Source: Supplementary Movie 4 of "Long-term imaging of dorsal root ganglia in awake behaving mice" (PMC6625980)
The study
The authors clamp neighbouring vertebrae with a metal mount and implant a small glass window over the fourth lumbar (L4) dorsal root ganglion of mice, so that the cell bodies of sensory neurons can be imaged by two-photon microscopy in awake animals, and use it to study neuronal activity at rest and with painful stimuli.

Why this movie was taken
It is part of the test of a noxious stimulus. A Thy1-GCaMP6s mouse, awake and restrained by the vertebral mount, received saline in the hind paw on day 1 and formalin (10 µl, 2%, over 20 s, under the skin of the sole on the imaged side) on day 2; this is day 2. A subset of sensory neurons carries the calcium sensor GCaMP6s in the cytoplasm (grey, brighter when calcium rises). Single panel; labels mark pre- and post-injection. The printed clock runs from 00:00 to 03:47 (read as min:s), about 0.76 s per frame. The paper images 30–200 µm below the ganglion surface. Scale bar 50 µm.

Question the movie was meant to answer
Does calcium in the sensory neuron cell bodies change around the paw injection, and if so in which cells, when and for how long?

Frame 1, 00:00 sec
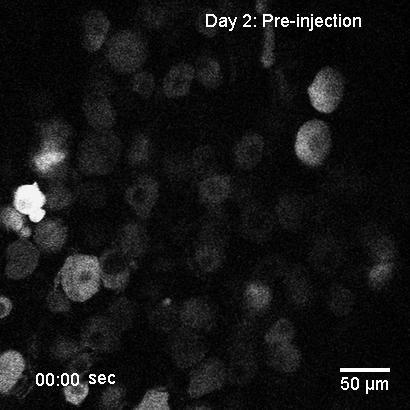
These rounded cells are the bodies of sensory neurons in the L4 ganglion, which supplies part of the hind limb, including the paw. Each is pseudounipolar: one stem axon splits into a branch to skin, muscle or joint and a branch to the spinal cord. Spikes starting at the peripheral ending can invade the cell body and open voltage-gated calcium channels there, so GCaMP6s reports firing, smoothed over a second or more. Satellite glia wrap each neuron but carry no sensor, so they probably occupy some of the dark gaps, along with non-expressing neurons. Formalin is known to excite nociceptor endings, largely through TRPA1, while the needle and injected volume can also recruit mechanoreceptors.

Before injection, most labelled neurons sit at dim, uneven baselines. Their bodies span roughly 20–45 µm, so several size classes are present, though size alone does not identify nociceptors. Several show a dark centre, the nucleus, as expected for a cytoplasmic sensor. A few are much brighter, and one lobed cell saturates the detector; it may be firing, overexpressing GCaMP or unhealthy with high calcium. One frame cannot separate resting calcium from expression level or depth, so only changes within each cell will reveal activity.

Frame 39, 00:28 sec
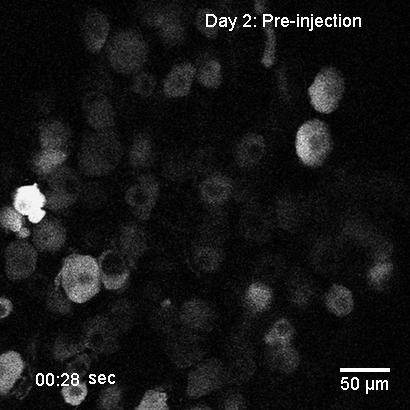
Before any injection, one small L4 neuron near the ganglion's lower edge fires in repeated bursts while most others stay at baseline. Its cytoplasm brightens to a vivid ring and dims again every few seconds, at about 00:03, 00:07, 00:12–00:17 and 00:23, and is bright again at 00:28. Neighbouring cells keep their outlines and do not pulse with it, so calcium entry explains this better than focus. The cell is probably spontaneously active or driven by posture; its modality is unknown.

Other candidates are weaker. A mid-sized neuron away from the saturated cell steps up between 00:19 and 00:24 and stays up, but the large neuron's nucleus loses contrast at the same moment, so a small depth change may have brought it into the plane. A neuron in the upper group peaks at 00:24 and then fades. The bright body above the saturated cell climbs until about 00:21 and declines smoothly over the next six seconds, as calcium clearance would look.

The mouse is awake, so movement or touch could drive such cells. The saturated cell never dips, which makes overexpression or chronically high calcium likelier than brief firing.

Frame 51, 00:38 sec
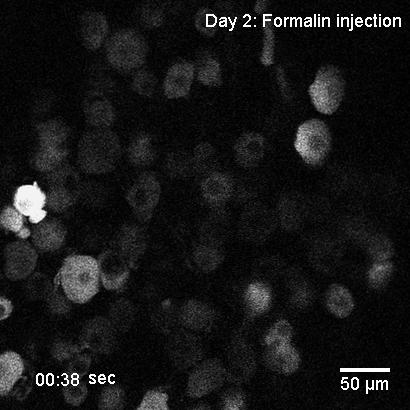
The L4 ganglion shows no coordinated calcium rise as formalin injection begins: the label has only just switched at 00:38, and most neurons remain near baseline. One body above the saturated cell dims after 00:28, flares at 00:36 while still labelled pre-injection, and is dim again by 00:38. That fall is fast for GCaMP6s. At the flare, the nearby large neuron also shows a clearer nucleus and a mid-sized neuron on the opposite side dims, then recovers. A brief shift in depth, perhaps as the awake mouse moved or was handled, therefore explains this better than firing alone. It also weakens the earlier firing candidates, whose outlines could hide such shifts.

At 00:38 the lower neuron of the touching pair is brighter than at 00:28. Needle-evoked spikes are possible, since even C-fibre conduction from paw to ganglion should take well under a second, but only persistence would distinguish calcium entry from motion.

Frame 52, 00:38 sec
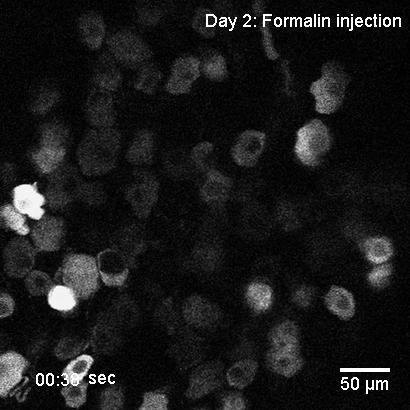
As the injection begins, a whole group of L4 neurons lights up within one second. A small-to-medium neuron, about 28 µm across and pressed against the large cell, goes from a faint haze to saturation. A smaller neuron below it becomes a vivid cytoplasmic ring around a dark nucleus. The small ring beside the large cell, the upper neuron of the touching pair at the far edge, the neuron below that pair and several others brighten in the same frame. Near-simultaneous volleys from many endings in one paw could load their cell bodies with calcium this fast.

The large neuron loses its nuclear outline, so the tissue also shifts in depth, probably as the awake mouse flinches or is handled, and some of the weaker brightening may come from that. Depth explains the saturated neuron poorly, since a cell that bright should have cast more haze beforehand.

The stimulus need not be formalin. In the companion saline movie of this field, neurons in matching positions, including the one beside the large cell, also light up as the needle goes in. Needle contact or injected volume, acting on mechanoreceptors or mechanically sensitive nociceptors, is therefore a sufficient cause.

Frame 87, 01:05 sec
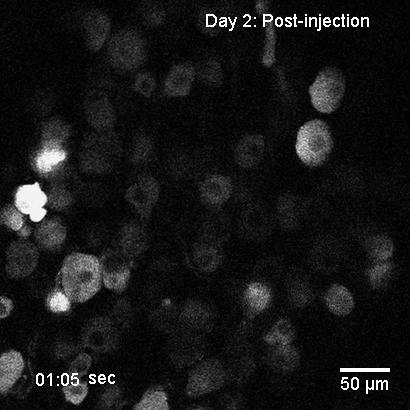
The neuron pressed against the large cell fires through the whole injection, while other L4 neurons respond in shorter, shared episodes. It stays saturated from 00:38 to about 01:03, several seconds after the label changes to post-injection at 00:58, and has only begun to dim by 01:05. Continued or repeated spiking fits this, although saturation hides the peak. The neuron in the matching place also outlasts a saline injection, so needle or volume may drive it.

The other cells behave like calcium, not motion. The vivid ring and the upper neuron of the touching pair at the far edge keep brightening until about 00:40, then lose half their signal in roughly 2–3 s. At 00:48–00:49 both jump again, together with the small ring beside the large cell and several others, while the large neuron's nucleus stays equally clear. A third, smaller volley comes at 01:02, again with that nucleus in view. Repeated stimulation by the needle, the spreading fluid or small paw movements probably drives these volleys.

The neuron above the lobed cell climbs to near saturation by 01:00. Many neurons stay dim, so the response belongs to a subset that tends to fire together.

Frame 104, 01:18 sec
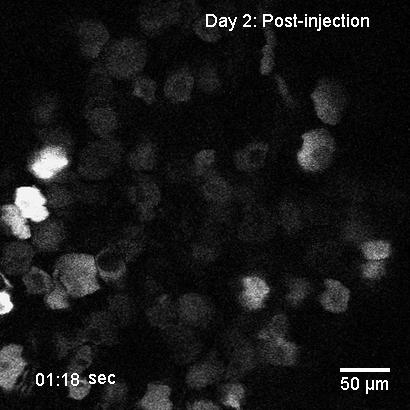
After the injection has ended, the L4 neurons fire together again, now with new members. At 01:07–01:08 many cells brighten within about a second as the tissue moves: the vivid ring, the small ring beside the large cell, the upper neuron of the touching pair and small neurons in the upper group. A neuron at the tissue edge, dim until now, saturates for the first time and then fades to a ring by about 01:16. The large neuron's nucleus blurs at the same moment, so depth adds something, but the edge neuron's fall over several seconds suits calcium clearance. At 01:18 the tissue jerks during the scan, outlines become jagged and several of the same cells rise again. Flinching after formalin could cause these movements, but the paw is not in view.

The neuron pressed against the large cell falls to about half its signal by 01:09, climbs back to near saturation at 01:14 and fades by 01:18, so it fires a second, shorter bout.

The upper touching neuron stays bright throughout, as repeated bursts would keep it. The small lower-edge neuron is also bright, but it pulsed before the injection, so this is no sign of formalin.

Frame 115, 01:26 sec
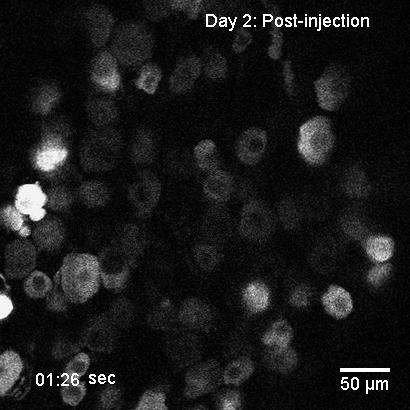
The co-active L4 neurons clear their calcium after the movement at 01:18, then fire together again at 01:26. From 01:20 to 01:25 the small ring beside the large cell, a small upper neuron and a neuron in the upper group fade smoothly, the ring losing half its signal in about 1.5 s. The edge neuron leaves saturation and declines more slowly. Meanwhile the large neuron's nucleus and most neighbours keep their profiles, which depth change would not allow.

At 01:26 all of these brighten again within a single frame, together with the upper touching neuron and the one below the pair, as another movement slightly blurs the large cell's nucleus. The shared timing suggests one common drive, probably movement of the limb or trunk exciting mechanosensory afferents, or a volley from the injected paw that makes the mouse flinch. At this frame rate the order cannot be resolved.

The neuron pressed against the large cell, which responded to the injection, fades to baseline by 01:24 and takes no visible part in the volley at 01:26. Its drive therefore differs from that of the group. Most labelled neurons remain dim.

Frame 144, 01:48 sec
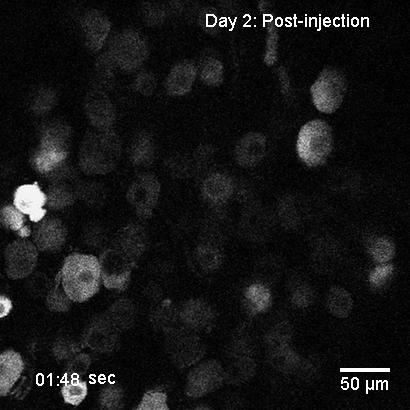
The L4 neurons give further shared volleys after formalin, and different members join each time. After 01:26 the group fades as calcium clears. At 01:35–01:36 the small ring beside the large cell and small neurons in the upper and lower parts of the ganglion brighten first. At 01:37 a mid-sized neuron next to the brighter upper pair flashes from dim to a vivid cytoplasmic ring and is nearly back to baseline by 01:41. It was dim at 01:26 in a similar plane, so a short spike burst explains the flash. The upper-group neuron also flares at 01:37 and loses half its signal in about 1.5 s, the same pace as the mid-sized cell, which supports firing there too.

A smaller volley at 01:41 lights the vivid ring below the large cell and lifts the upper touching neuron further. The edge neuron is saturated from 01:37 to beyond 01:42. By 01:48 the touching neuron and the one below it have faded considerably.

Each volley comes with a tissue movement, so limb or trunk mechanics, or flinches driven by the injured paw, probably recruit these cells in varying combinations. Most neurons still stay dim.

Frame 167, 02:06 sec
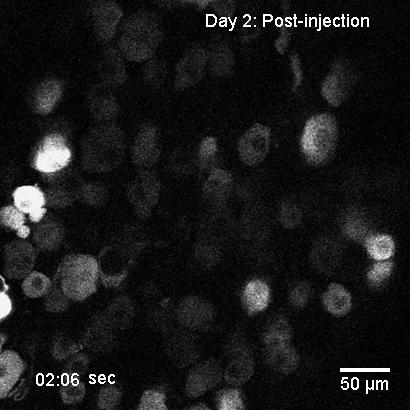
About a minute after the injection ended, the L4 neurons still fire in shared, movement-linked volleys, with quiet between. At 01:50–01:52 the upper touching neuron nearly triples in brightness over three frames, and the lower of two adjoining cells nearby reaches its strongest signal. The neuron below the touching pair, the vivid ring and the small ring beside the large cell rise with them. The tissue moves and the large neuron's nucleus blurs around 01:52, but it is clear again within about two seconds, while the touching neuron takes roughly ten seconds to sink to its starting level. Spiking followed by calcium clearance fits that, and depth does not.

By 02:00 the neuron below the pair has faded too. A weak volley passes then, and at 02:04–02:06 a stronger one coincides with one of the larger movements so far. The small ring, a small upper neuron, a body at the lower edge, the edge neuron, the upper touching neuron and the cell above the lobed neuron all brighten. The vivid ring hardly joins, so the members vary in a way that one change of plane would not readily produce.

Behavioural first-phase pain typically lasts several minutes in rodents, so flinching could well continue.

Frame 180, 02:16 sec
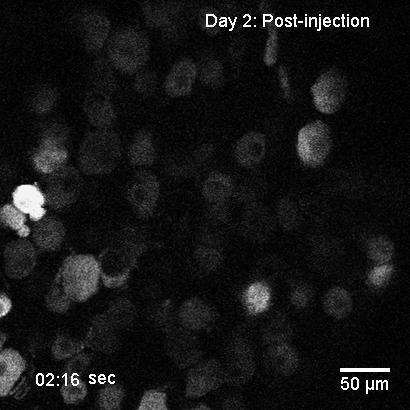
The L4 neurons clear the calcium from the volley at 02:06, and no new one follows for these ten seconds. The small ring beside the large cell, a small upper neuron and a body at the lower edge are near baseline within about eight seconds. Over the same time the large neuron's nucleus stays blurred, so the tissue has not returned to its earlier plane. The rings therefore fade because calcium is pumped and buffered, while GCaMP6s unbinds, and not because they have left focus.

The upper touching neuron falls more slowly, from its peak at 02:06 to about a third by 02:16, and its lower partner dims less. The mid-sized neuron below the pair fades alongside. The neuron above the lobed cell drops from near saturation to moderate brightness, mostly by 02:11; a neighbour beneath it gains a larger profile, so the new plane may contribute there. The edge neuron holds saturation longest, which suggests a larger load or continued spikes.

The lobed cell stays saturated through all of this, again suggesting a chronic state. With the mouse apparently still, the movement-linked group falls silent.

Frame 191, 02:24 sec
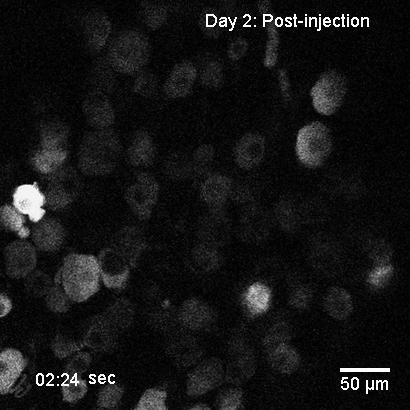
The L4 ganglion is quiet through these seconds, with no shared volley, the longest such gap since the injection. The upper touching neuron sinks to its baseline while its lower partner stays brighter. The edge neuron finally leaves saturation and dims to a ring, which fits slow calcium clearance without renewed firing. The tissue scarcely moves meanwhile, so movement and group firing stop together.

The small neuron near the lower edge brightens to a ring around 02:19–02:20 and dims by 02:21. It has pulsed like this since before the injection, so its activity probably continues independently of formalin.

The large neuron's nucleus remains blurred, so the ganglion still sits at the depth reached at 02:06. A slow drift there probably explains several steady changes: a small upper neuron emerges as a dim ring, a faint cell above the lobed neuron fades, and one cell of the bright upper pair dims to roughly half its signal. The last could also be falling calcium.

The neuron above the lobed cell dips and partly recovers without a clear burst.

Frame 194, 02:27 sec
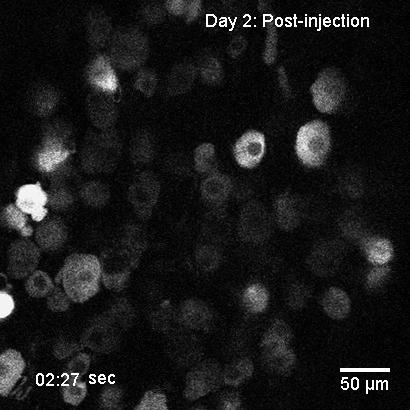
The silence ends as a movement shifts the ganglion and a large group of L4 neurons fires together. Outlines become jagged at 02:25–02:26. The edge neuron saturates at 02:25, the small ring beside the large cell and a body at the lower edge peak around 02:26, and the mid-sized neuron next to the bright upper pair goes from dim at 02:25 to vivid at 02:27, about 50 s after its transient at 01:37. Its dark nucleus was already visible at 02:24, so calcium entry during spikes fits better than a change of focus. The upper-group neuron gives its strongest flare so far at 02:27, and the upper touching neuron rises from baseline to several times its brightness.

The plane changes too: the large cell's nucleus, hidden since 02:06, is clear again at 02:27, and one of the bright upper pair brightens with it. Depth may explain that cell and the dimming of the lower touching neuron, but hardly the rises elsewhere, several of which also occurred in volleys when this nucleus stayed clear.

The members differ again, with the vivid ring below the large cell almost silent. That suits afferents each tuned to particular movements.

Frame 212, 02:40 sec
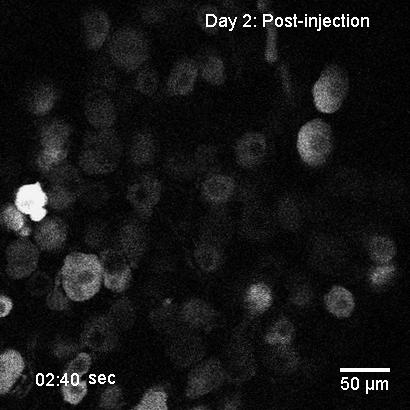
The co-active L4 neurons clear their calcium, each at its own pace, and a smaller volley follows. The mid-sized neuron next to the bright upper pair falls sharply by 02:29 and is near baseline by 02:31, while its outline and dark nucleus stay visible. The upper-group neuron takes about four seconds to lose half its signal and fades by 02:33. Different loads, pumps and numbers of late spikes could account for the difference, since both started together.

At 02:33–02:34 the tissue twitches and another subset responds: the vivid ring below the large cell, the neuron below the touching pair, a small cell above the lobed neuron and the upper touching neuron all brighten, and the edge neuron returns to near saturation. The large cell's nucleus blurs for only one frame, whereas the touching neuron and the edge neuron fade over several seconds, down to 02:40. The mid-sized and upper-group neurons do not take part.

The lower touching neuron brightens slightly by 02:40, where a small depth change could contribute. So about 95 s after the injection began, the ganglion still gives brief volleys whose membership changes with each movement.

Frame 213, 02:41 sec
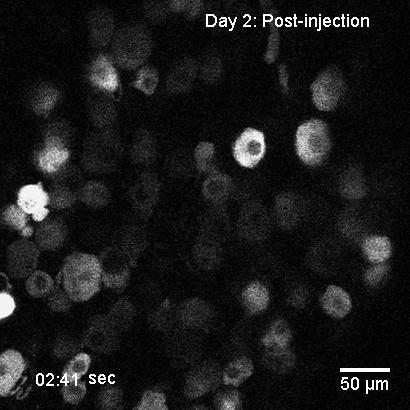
A strong shared volley begins, and the mid-sized neuron next to the bright upper pair leads it with its third burst, after those at 01:37 and 02:27. Within about a second its cytoplasm goes from dim to near saturation around a nucleus already visible at 02:40, while the adjacent bright pair changes little. Spike-driven calcium entry explains this better than depth.

The upper-group neuron, the edge neuron, the small ring beside the large cell, the vivid ring below it, the upper touching neuron and small bodies at the lower edge brighten in the same frame. The ganglion shifts as well, and the large cell's nucleus blurs, so depth may add to the weaker rises. Most of these cells have lit up together in earlier volleys and then faded at calcium's pace, which makes co-firing the simpler reading.

All three large bursts of the mid-sized neuron coincide with tissue movement, yet the cell stayed dim during other volleys, such as 01:26. It may be a mechanosensory afferent driven by certain movements, or a nociceptor whose firing accompanies flinching; the movie cannot distinguish these. Most labelled neurons outside the group stay dim.

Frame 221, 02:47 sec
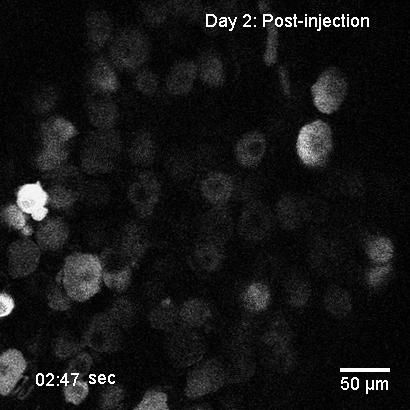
The group that fired at 02:41 stops and clears its calcium. The mid-sized neuron next to the bright upper pair is still near saturation at 02:42, then fades progressively to near baseline by 02:47. Its outline and dark nucleus stay visible while the adjacent bright cell holds its signal, so calcium removal by pumps and buffers, followed by slow release from GCaMP6s, explains the decline better than loss of focus.

The other members fade at their own rates. The small ring beside the large cell and the bodies at the lower edge are almost gone by 02:45, the upper-group neuron loses half its signal in about five seconds, and the upper touching neuron is still well above baseline at 02:47. The edge neuron leaves saturation last. The large cell's nucleus is visible again by about 02:43, so most of this fading happens after the plane has returned. A body that emerges above the lobed cell is better explained by a small residual shift.

No new volley occurs, so these neurons are quieting about 110 s after the injection began.

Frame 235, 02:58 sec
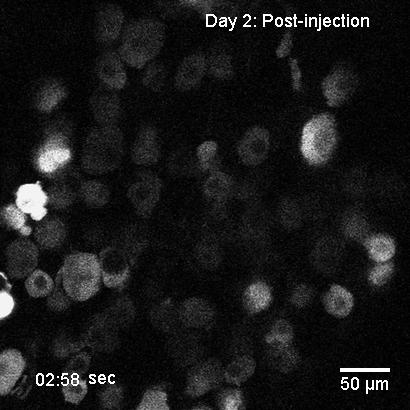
The L4 neurons stay quiet until about 02:53, then a shared volley follows as another movement shifts the ganglion, two minutes after the injection. In the quiet stretch the edge neuron fades to a dim ring, completing its clearance, and the small lower-edge neuron brightens around 02:50–02:52 in another of the pulses it has shown since before the injection.

From 02:54 the small ring beside the large cell and a small upper neuron rise, and the edge neuron saturates again. By 02:56–02:57 outlines are jagged and the upper touching neuron, the neuron below the pair, a body at the lower edge and the cell above the lobed neuron have all brightened. Because the rise begins while the large cell's nucleus is still clear and before the largest displacement, firing is the better explanation for the early members. The nucleus blurs by 02:57, so depth may add to the later ones, especially the cell above the lobed neuron, whose profile differs from before.

The mid-sized neuron next to the brighter pair rises only modestly, and the upper-group neuron and vivid ring barely respond. This movement therefore recruits a different subset from the one at 02:41.

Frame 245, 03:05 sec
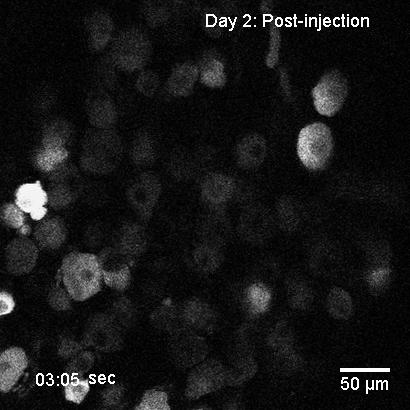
The L4 neurons clear the calcium from the last volley as the mouse apparently settles. The neuron below the touching pair fades stepwise from 02:58 to 03:05 while its outline stays visible and a bright neighbour toward the ganglion's centre barely changes. The upper touching neuron returns to baseline, and the edge neuron stays saturated until about 03:02 before its nucleus reappears. The small ring beside the large cell still glows at 02:59–03:00, after the large cell's nucleus has come back into view, and only then fades, so falling calcium and not the change of plane removes it.

Two cells act on their own. A neuron in the upper group brightens from about 02:59 to a broad peak at 03:03–03:05, as it did briefly before the injection; firing is likely, since neighbours in the same group hold steady. A small neuron between the one below the pair and the central bright cell, almost invisible until now, flares at 03:00–03:01 and fades by 03:03, probably a brief burst.

The mid-sized neuron next to the brighter pair stays near baseline. The ganglion returns to sparse, unsynchronized activity.

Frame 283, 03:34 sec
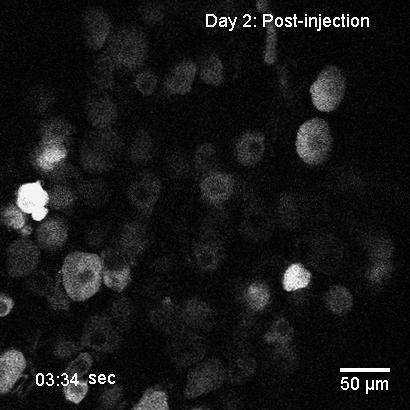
One small L4 neuron, about 26 µm across, begins a sustained response more than two minutes after formalin. This is the cell that flared briefly at 03:00. Dim again until 03:20, it rises over about four seconds to near saturation and is still bright at 03:34. The large cell's nucleus and the ringed neurons nearby keep their profiles, so calcium entry during spiking explains the rise better than depth. A single burst would probably have begun clearing within ten seconds, as other cells' did, so continued or repeated firing is likelier. Its size and persistence would suit a nociceptor driven by formalin, but neither identifies it.

The movement-linked group fires more weakly now. At 03:15–03:16 one of the largest tissue movements brings back the edge neuron, the small ring beside the large cell, the upper touching neuron and the one below it, all well below their strongest signals except the edge neuron, which saturates and then dims to a ring by 03:25. A small volley at 03:29 leaves the large cell's nucleus clear.

The upper-group neuron, bright at 03:05, fades by about 03:12 with its outline intact, which favours firing over its having entered the plane. Most neurons stay dim.

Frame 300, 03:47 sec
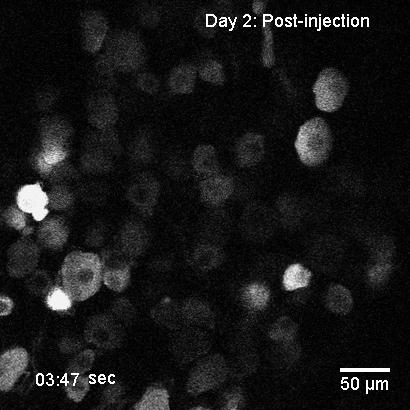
The neuron pressed against the large cell, the one that saturated during the injection, fires strongly again almost three minutes after that injection ended. It has been at baseline since 01:24. Its cytoplasm is barely visible at 03:39, forms a bright ring around a dark nucleus at 03:40, saturates by 03:41 and stays so to 03:47. The large cell keeps its nucleus and profile throughout, so spike-driven calcium entry explains the rise better than depth. The sharp onset comes without an obvious movement, unlike the shared volleys. Its first response could be mechanical, since saline drives the neuron in the matching place too; this second one appears with no visible stimulus, and no comparable return occurs in the saline movie. Formalin acting on its ending is therefore plausible but unproven.

The neuron that brightened by 03:24 is still bright over 20 s later, supporting continued or repeated firing, although slow clearance could prolong its signal.

From 03:41 the small ring beside the large cell and the edge neuron rise modestly, and outlines are jagged at 03:45, so weak movement-linked activity persists. Most other neurons barely change.

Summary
These L4 neurons carry signals from the hind limb to the spinal cord. Spikes from their peripheral endings can invade the cell body and open calcium channels, so GCaMP6s reports firing with a lag.

Before injection most labelled neurons were dim, though one small neuron near the lower edge pulsed every few seconds throughout. At 00:38 a group of a dozen or so neurons lit up together, and the one pressed against the large cell stayed saturated until about 01:03. It fired a second bout around 01:14 and was quiet by 01:24.

Afterward much of the same group kept firing in shared volleys, about fifteen by 03:16, usually with a visible tissue movement and with changing membership. Most small members lost half their signal in about 1.5–4 s, the pace of calcium clearance. Depth also shifted, but the rings faded even while the plane stayed displaced (02:06–02:16) and rose when it had not changed (00:48, 01:02). Late on, one small neuron lit up from 03:20 and the injection-responsive neuron fired again from 03:40; both were bright at the end.

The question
Yes, calcium changes, in a subset that partly fires together, while many labelled neurons stay dim. Three kinds of response appear. The first is the burst at 00:38, lasting seconds in most members and about 25 s in the neuron beside the large cell. The companion saline movie shows the same in matching cells, so needle or volume suffices for it. The second is the run of volleys after the injection. After saline, the cells that could be matched showed no strong shared volley beyond about 00:53, so these are the clearest difference on the formalin day; formalin pain making the mouse flinch would explain them. The third is sustained firing in two neurons late in the movie, with no comparable return of the injection-responsive cell after saline. One animal, imaged on different days in slightly different planes without paw video, cannot prove that formalin caused these or identify nociceptors.

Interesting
1. The volleys follow movement and recruit different neurons each time; the mid-sized neuron, for example, burst strongly only at 01:37, 02:27 and 02:41. They may be mechanosensory or muscle afferents reporting flinches, or nociceptors whose firing triggers them. I am fairly confident that most are calcium signals, but not of cause or order. Faster volumetric imaging with paw video, and gentle passive movement of the limb, could separate these.

2. One neuron responded to the injection, fell silent for over two minutes, then fired again without obvious movement. In rat skin-nerve recordings, formaldehyde excites fibres and at high concentration then silences their endings before a second discharge [PMC8957662], although that second phase normally comes later than this. Longer recording after saline and several formalin doses could test whether the relapse is chemical. My confidence in a formalin cause is low to moderate.

3. Whenever that neuron saturated, the large neuron pressed against it barely changed. This argues against strong cross-excitation between them; in other work, injury or inflammation enhances gap-junction-mediated interactions between ganglion neurons [PMC9916822]. My confidence is moderate, since weak depolarization would not show. Imaging after inflammation, with and without gap-junction blockers, could test it.

